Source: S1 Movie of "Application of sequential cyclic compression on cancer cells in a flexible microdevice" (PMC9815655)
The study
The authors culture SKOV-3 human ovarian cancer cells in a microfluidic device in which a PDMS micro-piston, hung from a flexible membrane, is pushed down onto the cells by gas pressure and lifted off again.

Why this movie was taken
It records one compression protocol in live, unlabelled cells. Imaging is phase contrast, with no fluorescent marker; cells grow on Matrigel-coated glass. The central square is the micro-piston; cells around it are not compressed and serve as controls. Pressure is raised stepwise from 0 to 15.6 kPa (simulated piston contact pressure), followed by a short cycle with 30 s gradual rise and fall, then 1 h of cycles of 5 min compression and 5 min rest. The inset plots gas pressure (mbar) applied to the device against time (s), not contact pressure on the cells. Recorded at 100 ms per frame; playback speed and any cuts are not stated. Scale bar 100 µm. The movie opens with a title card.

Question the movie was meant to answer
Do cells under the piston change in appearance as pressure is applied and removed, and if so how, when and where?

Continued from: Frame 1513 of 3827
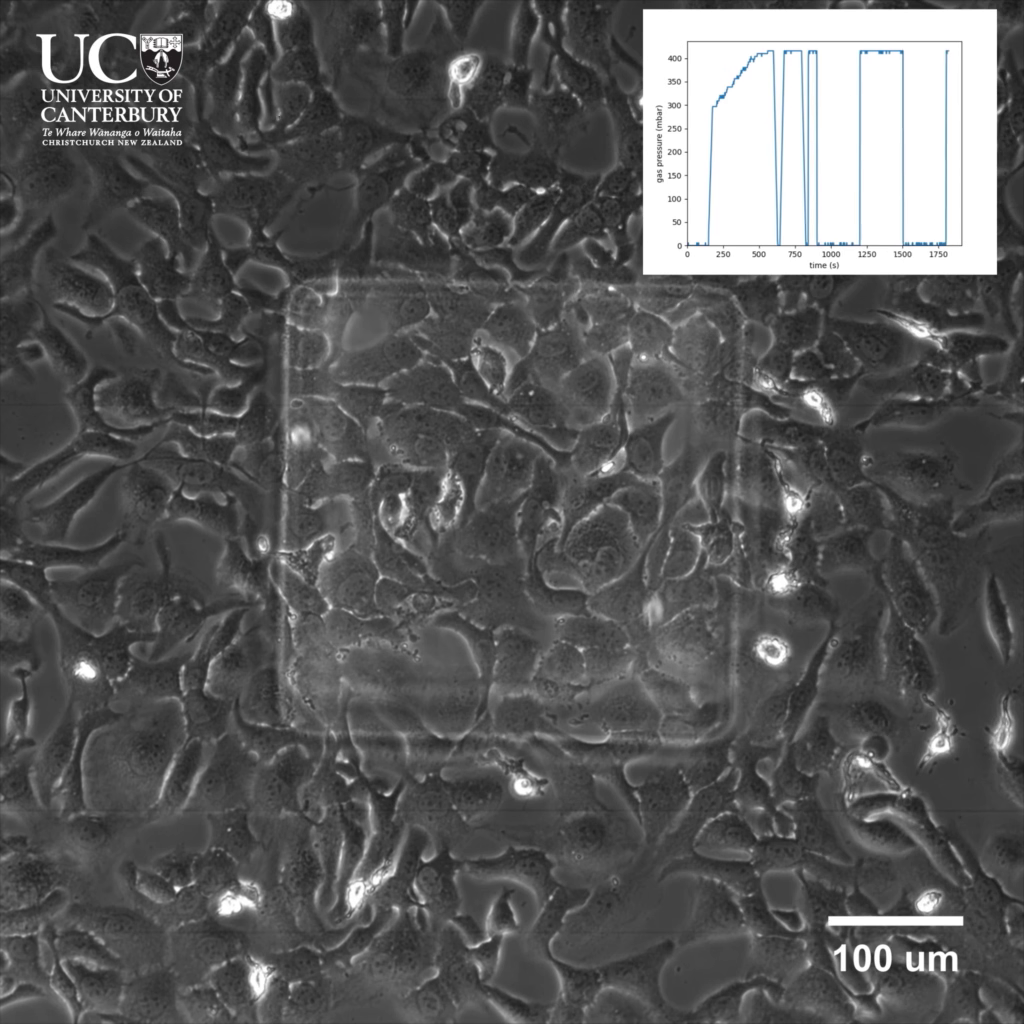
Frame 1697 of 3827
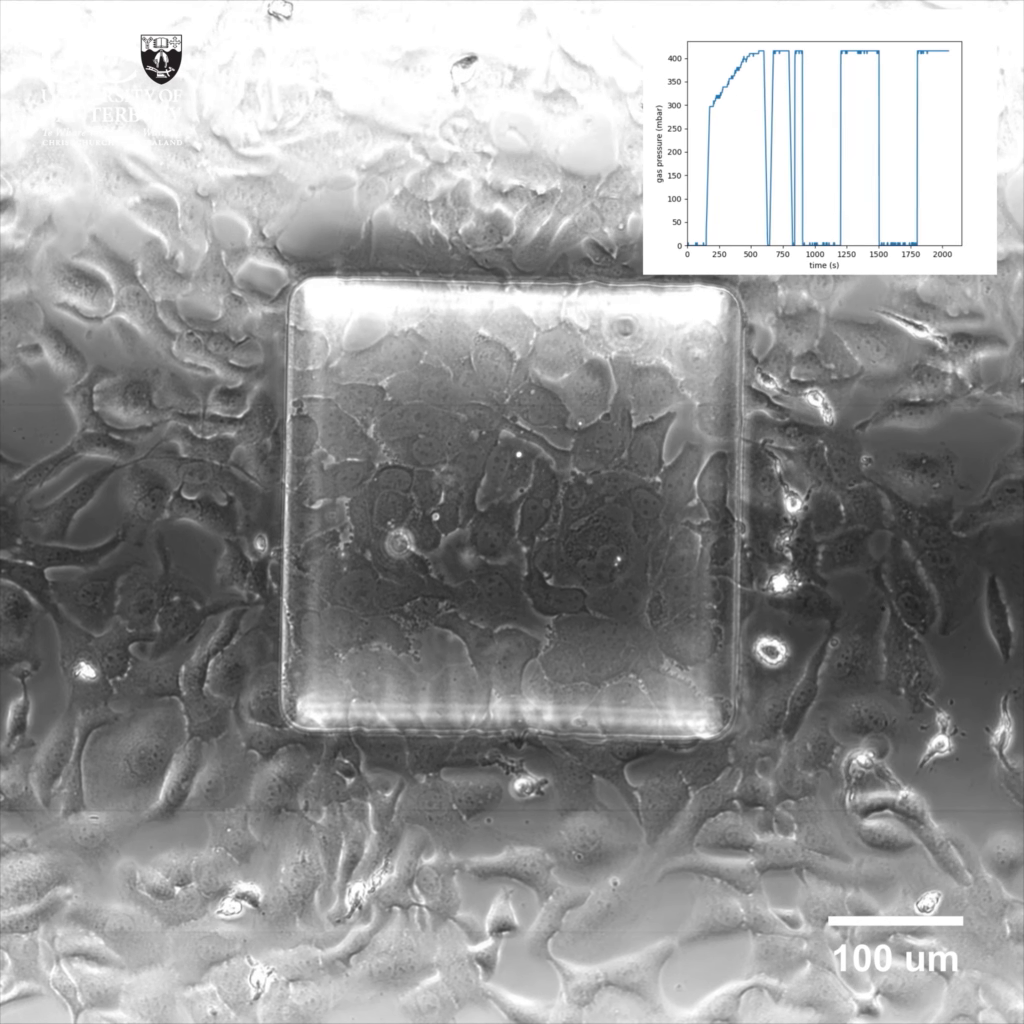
The SKOV-3 cells under the piston are flattening for a second long hold, in the same order as before: the oval cell yields at once and its companions later. The oval cell lost most of its bright rim within about 20 s of the real load, while its granular neighbour and the beaded-edged cell above them still showed relief at about 40 s. Over the next minute or two the beaded-edged cell faded to a faint outline, and the neighbour's contrast shrank over minutes to a few specks. Pressure was constant throughout, so viscous flow and fluid loss probably drive this slow phase, though PDMS creep could share it.

The beaded-edged cell's earlier narrowing did not protect it. Nearby, thin borders sharpen as bodies flatten, possibly where membrane is pushed outward or folded. Nuclei remain discernible in several cells, arguing against widespread lysis, and refractile unloaded neighbours stay bright. Only release can show whether the neighbour is merely flattened or injured.

The ringed body beside the oval cell reappears in the same place, strengthening the case that it belongs to the piston.

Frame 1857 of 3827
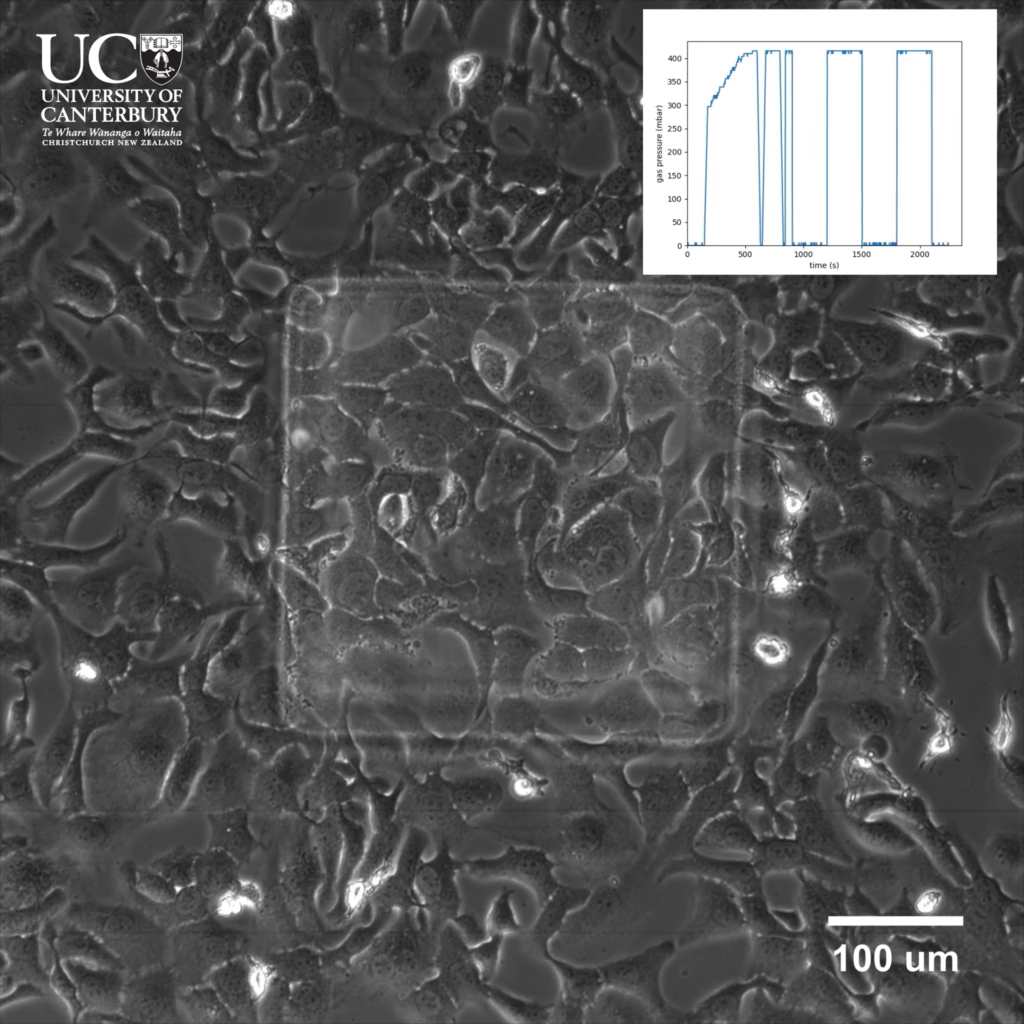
The compressed SKOV-3 cells have rebounded from a second 5 min hold, so repeated squeezing has not abolished their elastic recovery. Late in the hold they barely changed, suggesting that most creep and fluid loss was over. After gas pressure dropped to zero, the oval cell soon stood up with a bright rim, then changed little over roughly 130 s of rest. The granular neighbour also regained relief from its few specks, so it was flattened rather than wholly destroyed, but its lasting granularity leaves membrane injury possible.

The beaded-edged cell recovers more slowly: its body is broad and dark at release, then over about 2 min narrows within a paler leaf-shaped outline as its interior lightens. It narrowed at the same pace after the previous hold, so this is a repeatable drawing-up, by actomyosin contraction, partial detachment or both. The thin cell below the oval one stays coarsely granular, so its change outlasts a full cycle. The large cell right of centre again shows curved ridges around its nucleus, probably load-folded membrane that has yet to smooth out. Many nuclei remain visible, and unloaded neighbours keep their shapes.

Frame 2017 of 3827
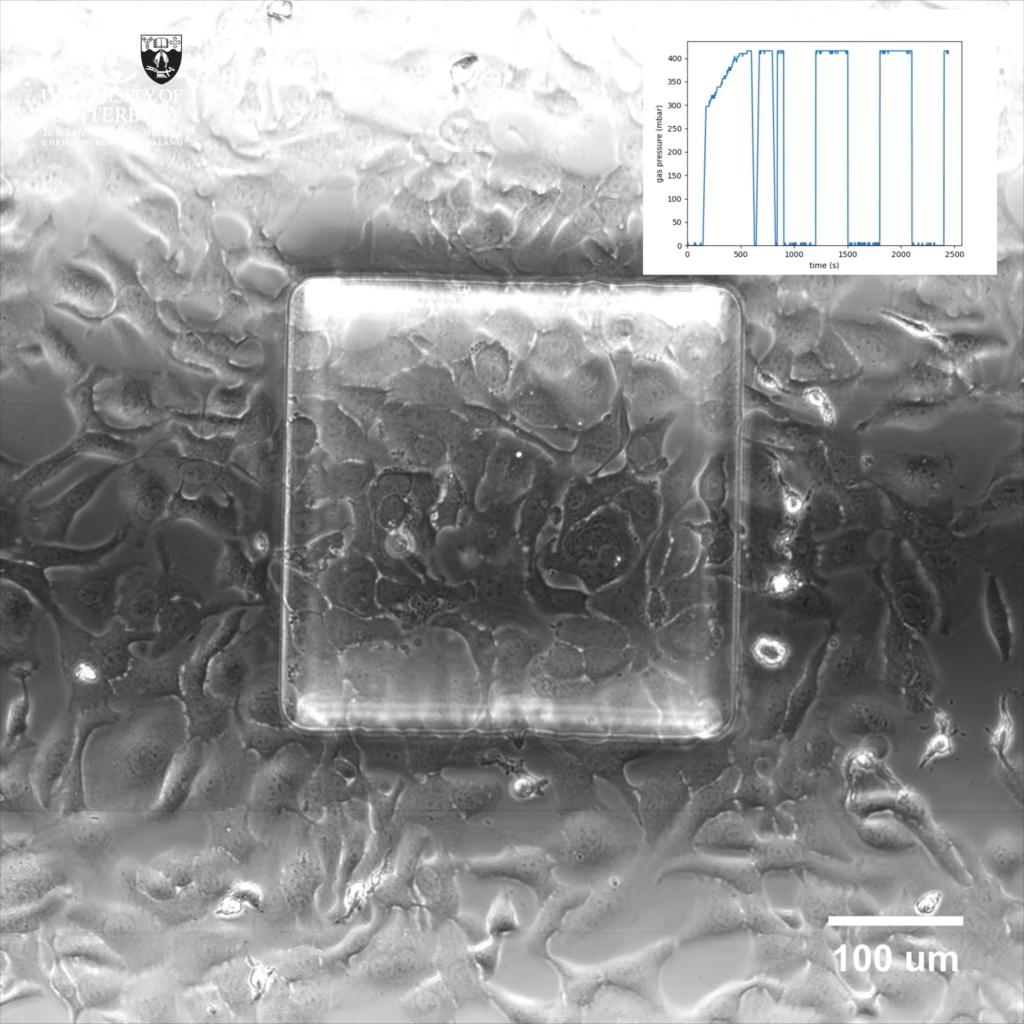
The SKOV-3 cells are flattening under a third long hold, after a rest in which most shapes stayed steady. As before, the elastic rebound was finished early; the remaining roughly 170 s at zero gas pressure brought only local changes. The body of the beaded-edged cell narrowed and paled slightly further. Near the piston's centre, a small granular ring brightened into a compact body, which could be local rounding or bleb growth.

About 30 s after the real load, the oval cell has lost its bright rim and the beaded-edged cell is a faint, bead-bordered disc, while the granular neighbour keeps some relief. At the same delay in the second hold the oval cell was equally flat and the neighbour equally tall, so the cells are not yielding sooner with each cycle; their stiffness under load looks repeatable so far.

Several nuclei remain recognisable, and bright unloaded neighbours keep their shapes despite the shading, so widespread lysis is not evident.

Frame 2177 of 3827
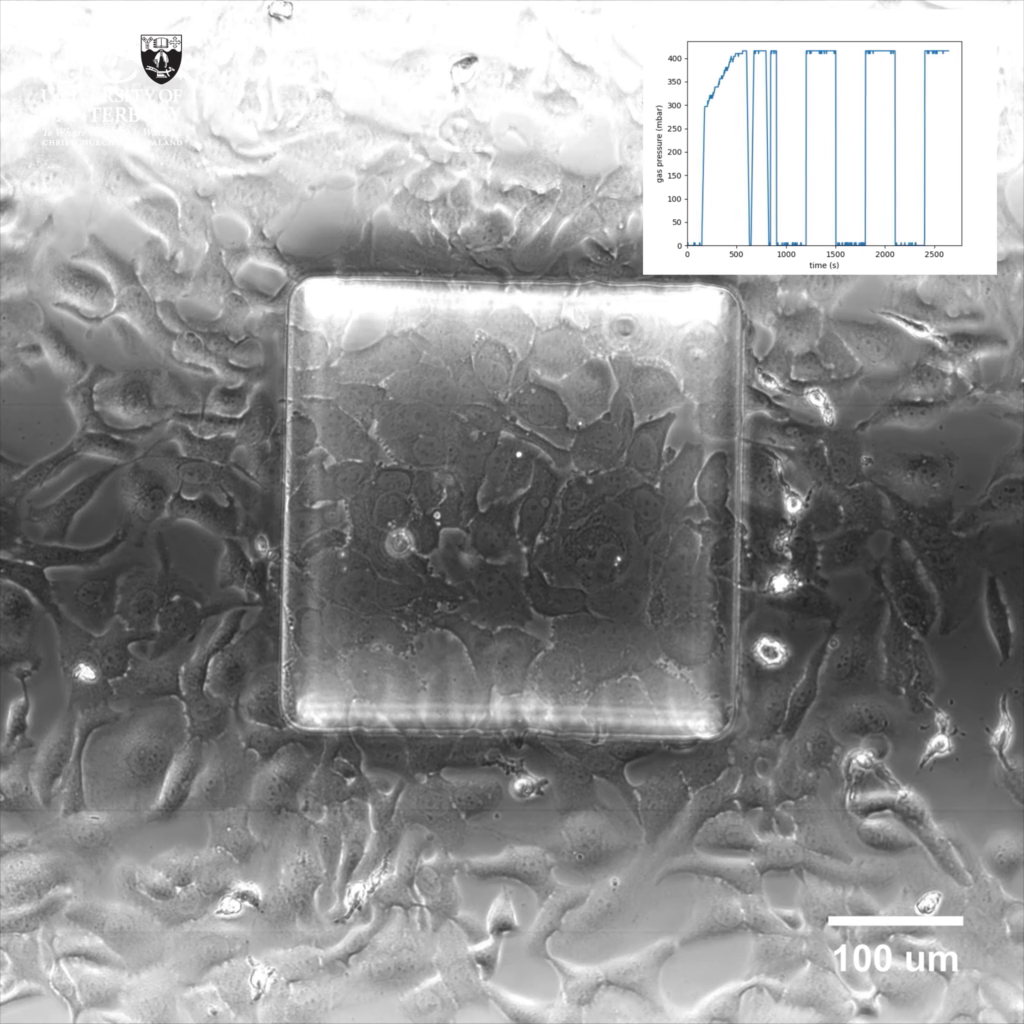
The flattened SKOV-3 cells move from fast collapse into slow creep as the third long hold continues, to about 230 s at a steady 415 mbar. Most thick bodies lose their remaining relief within roughly the first 70 to 100 s of this interval, then change little. The cytoplasm and cortex probably approach a new balance as viscous flow and fluid loss slow, though PDMS creep may contribute. The granular neighbour again shrinks to a few specks and small rings, much as in the second hold.

The cell layer also begins to part. A smooth, pale pocket below the neighbour swells into a round head about 75 s into the hold, then flattens again; squeezed fluid between cells or a large bleb could do this. Late in the hold a second smooth gap, some 15 µm wide, appears beside the cell cluster lower right of centre, as if a border there has lost its grip.

The large cell right of centre loses its bright encircling ridge and develops fine curved wrinkles around its nucleus. Because these appear under load, they support the idea that compression folds its membrane. Several nuclei remain faintly recognisable, and unloaded neighbours hardly change, so compression drives this flattening without evidence of widespread rupture.

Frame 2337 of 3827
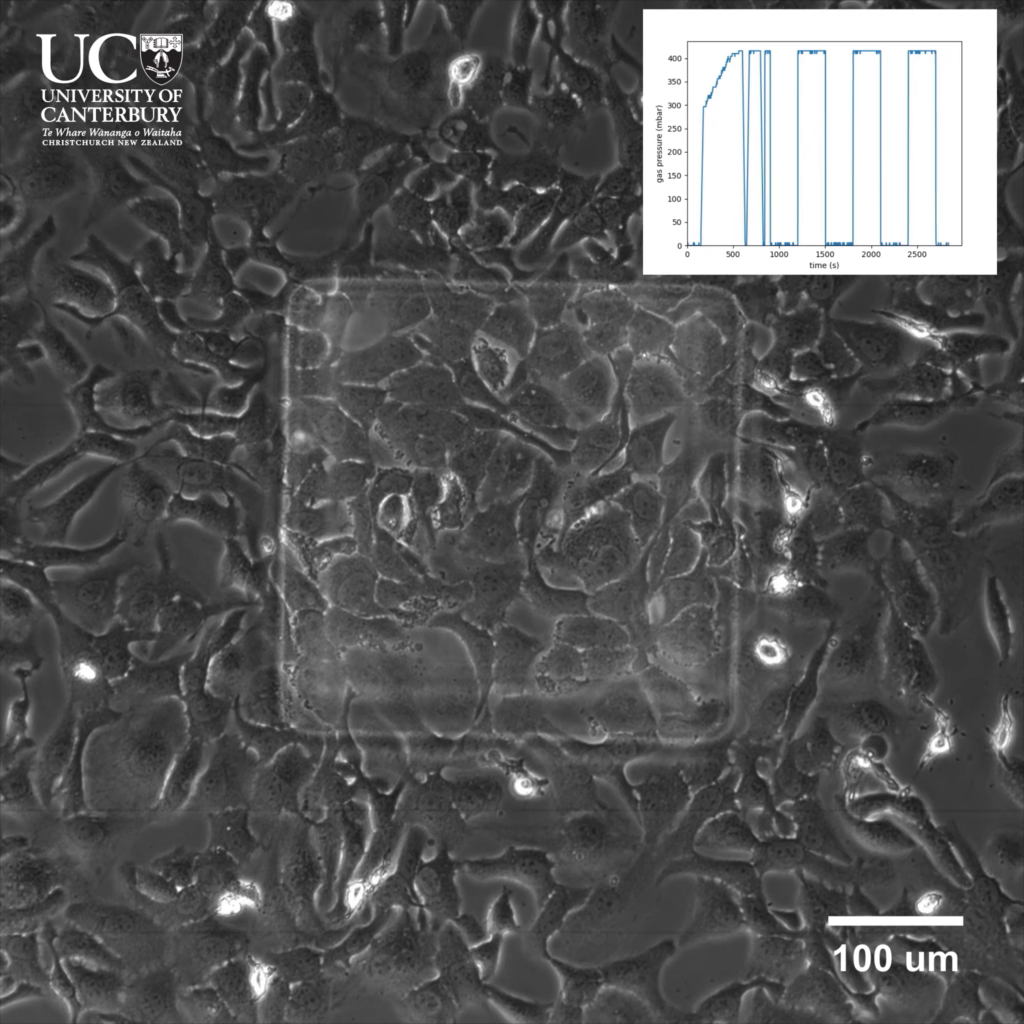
The compressed SKOV-3 cells have recoiled from a third 5 min hold, so their elastic framework of cortex and cytoskeleton still works. Soon after gas pressure dropped to zero, the oval cell stood up again with a bright rim, then changed little over roughly 125 s of rest. Its flattening in this hold therefore did not mean lost recoil.

Some cells recover height without regaining their old surface or place. The gap beside the lower-right cluster stays open after release and has widened to about 25 µm, so neighbouring cells have withdrawn from the matrix rather than merely thinned under load. The beaded-edged cell again narrows and pales inside its leaf-shaped outline while beads stay around its edge, as if drawing up into a taller body. The granular neighbour regains height but stays beaded. Repeated strain on membrane-cortex attachment could explain the beads, and early injury remains possible. The large cell right of centre keeps curved ridges around its nucleus, and a bright streak strengthens at its upper margin, possibly membrane refolding or local bulging.

Many nuclei remain visible, and unloaded neighbours keep their shapes.

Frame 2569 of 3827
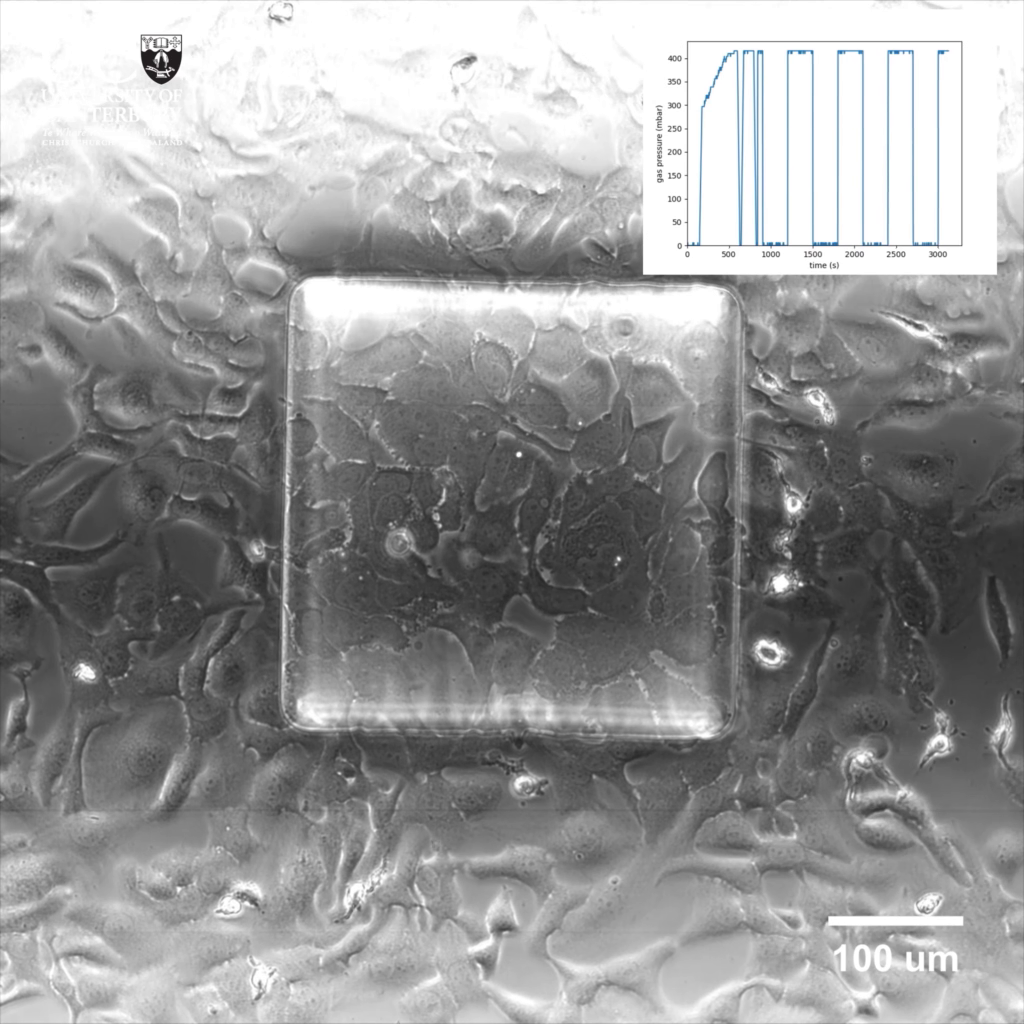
The SKOV-3 cells under the piston are flattening for a fourth long hold, after a rest in which most shapes were steady but the layer kept parting. Over the last 170 s or so at zero gas pressure, the oval cell and granular neighbour kept their relief, while the gap beside the lower-right cluster widened from about 25 to nearly 40 µm. Because it grew without load, cells at its edge are probably retracting actively where adhesion has weakened.

Within about 30 s of the real load the oval cell had lost its rim, but the beaded-edged cell still showed a firm outline; it sank to a faint, bead-bordered disc over roughly 2 min. This repeats the earlier holds and fits elastic collapse followed by creep and fluid loss.

The large cell's bright upper streak disappears under load, so it was probably a raised membrane fold or bulge. The granular neighbour keeps a chain of bright specks, perhaps stable blebs or injury. Several nuclei remain faintly visible, and most unloaded neighbours keep their shapes, arguing against widespread rupture.

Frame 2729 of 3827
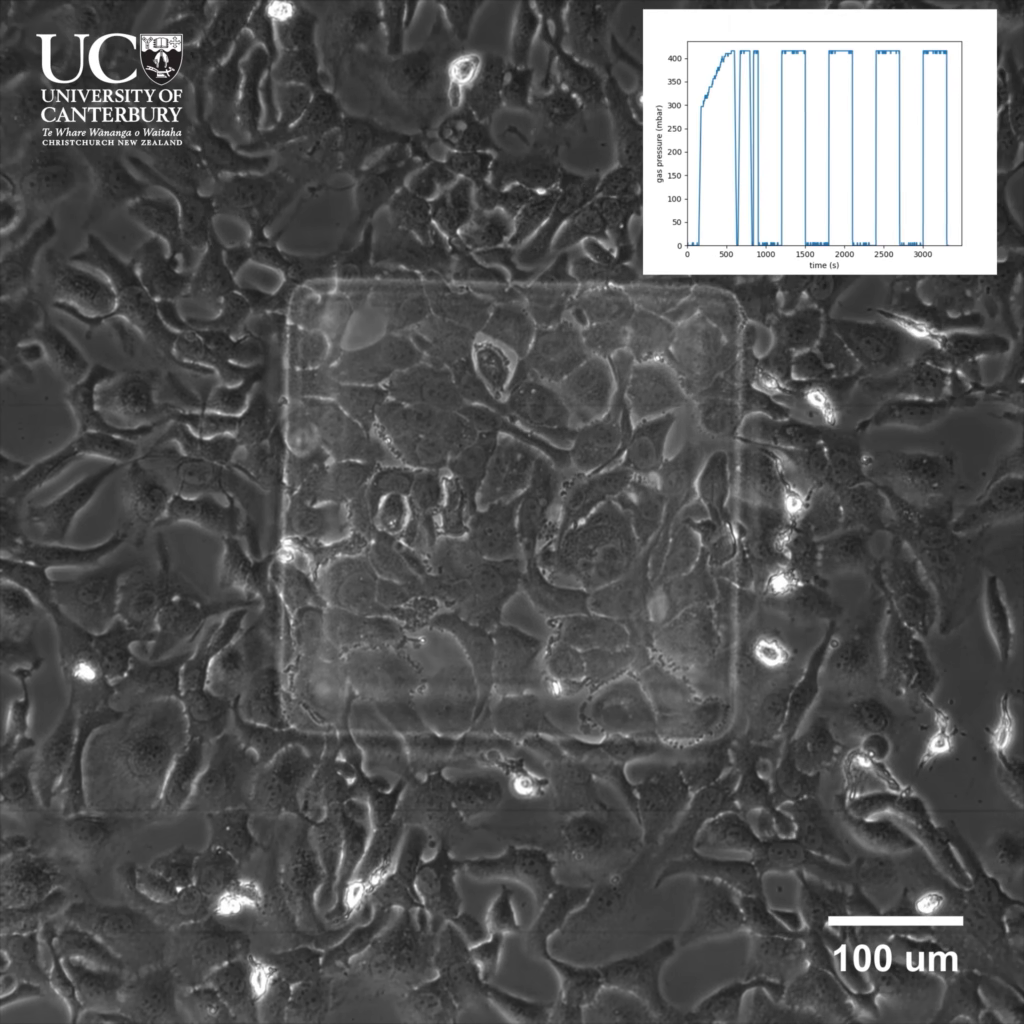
The SKOV-3 cells have just sprung back from their fourth 5 min hold, and recoil proves much faster than creep. Over the last 3 min or so at constant 415 mbar they barely changed; the granular neighbour merely dwindled to specks and small rings, and the beaded-edged cell stayed a thin disc. Within seconds of release the oval cell has a bright rim and the neighbour stands up again. Energy stored in the cortex and cytoskeleton probably drives this, since the cells were still flat shortly before release.

The cell lying across the piston's left rim fares worst. Under load a bright, rounded mass sits just outside the rim; on release it crumples inward under the piston, so the edge probably shears a cell whose two halves are loaded differently. A bright body also rises at the lower-left corner of the lower-right cluster. The beaded-edged cell's dark body has only begun to narrow within its leaf-shaped outline, so passive recoil and slower contraction remain possible.

Fine beads line several borders lower under the piston, and the large cell again has curved ridges, consistent with membrane left slack or blebbed by unloading. Nuclei remain visible in many cells, and neighbours away from the rim keep their shapes.

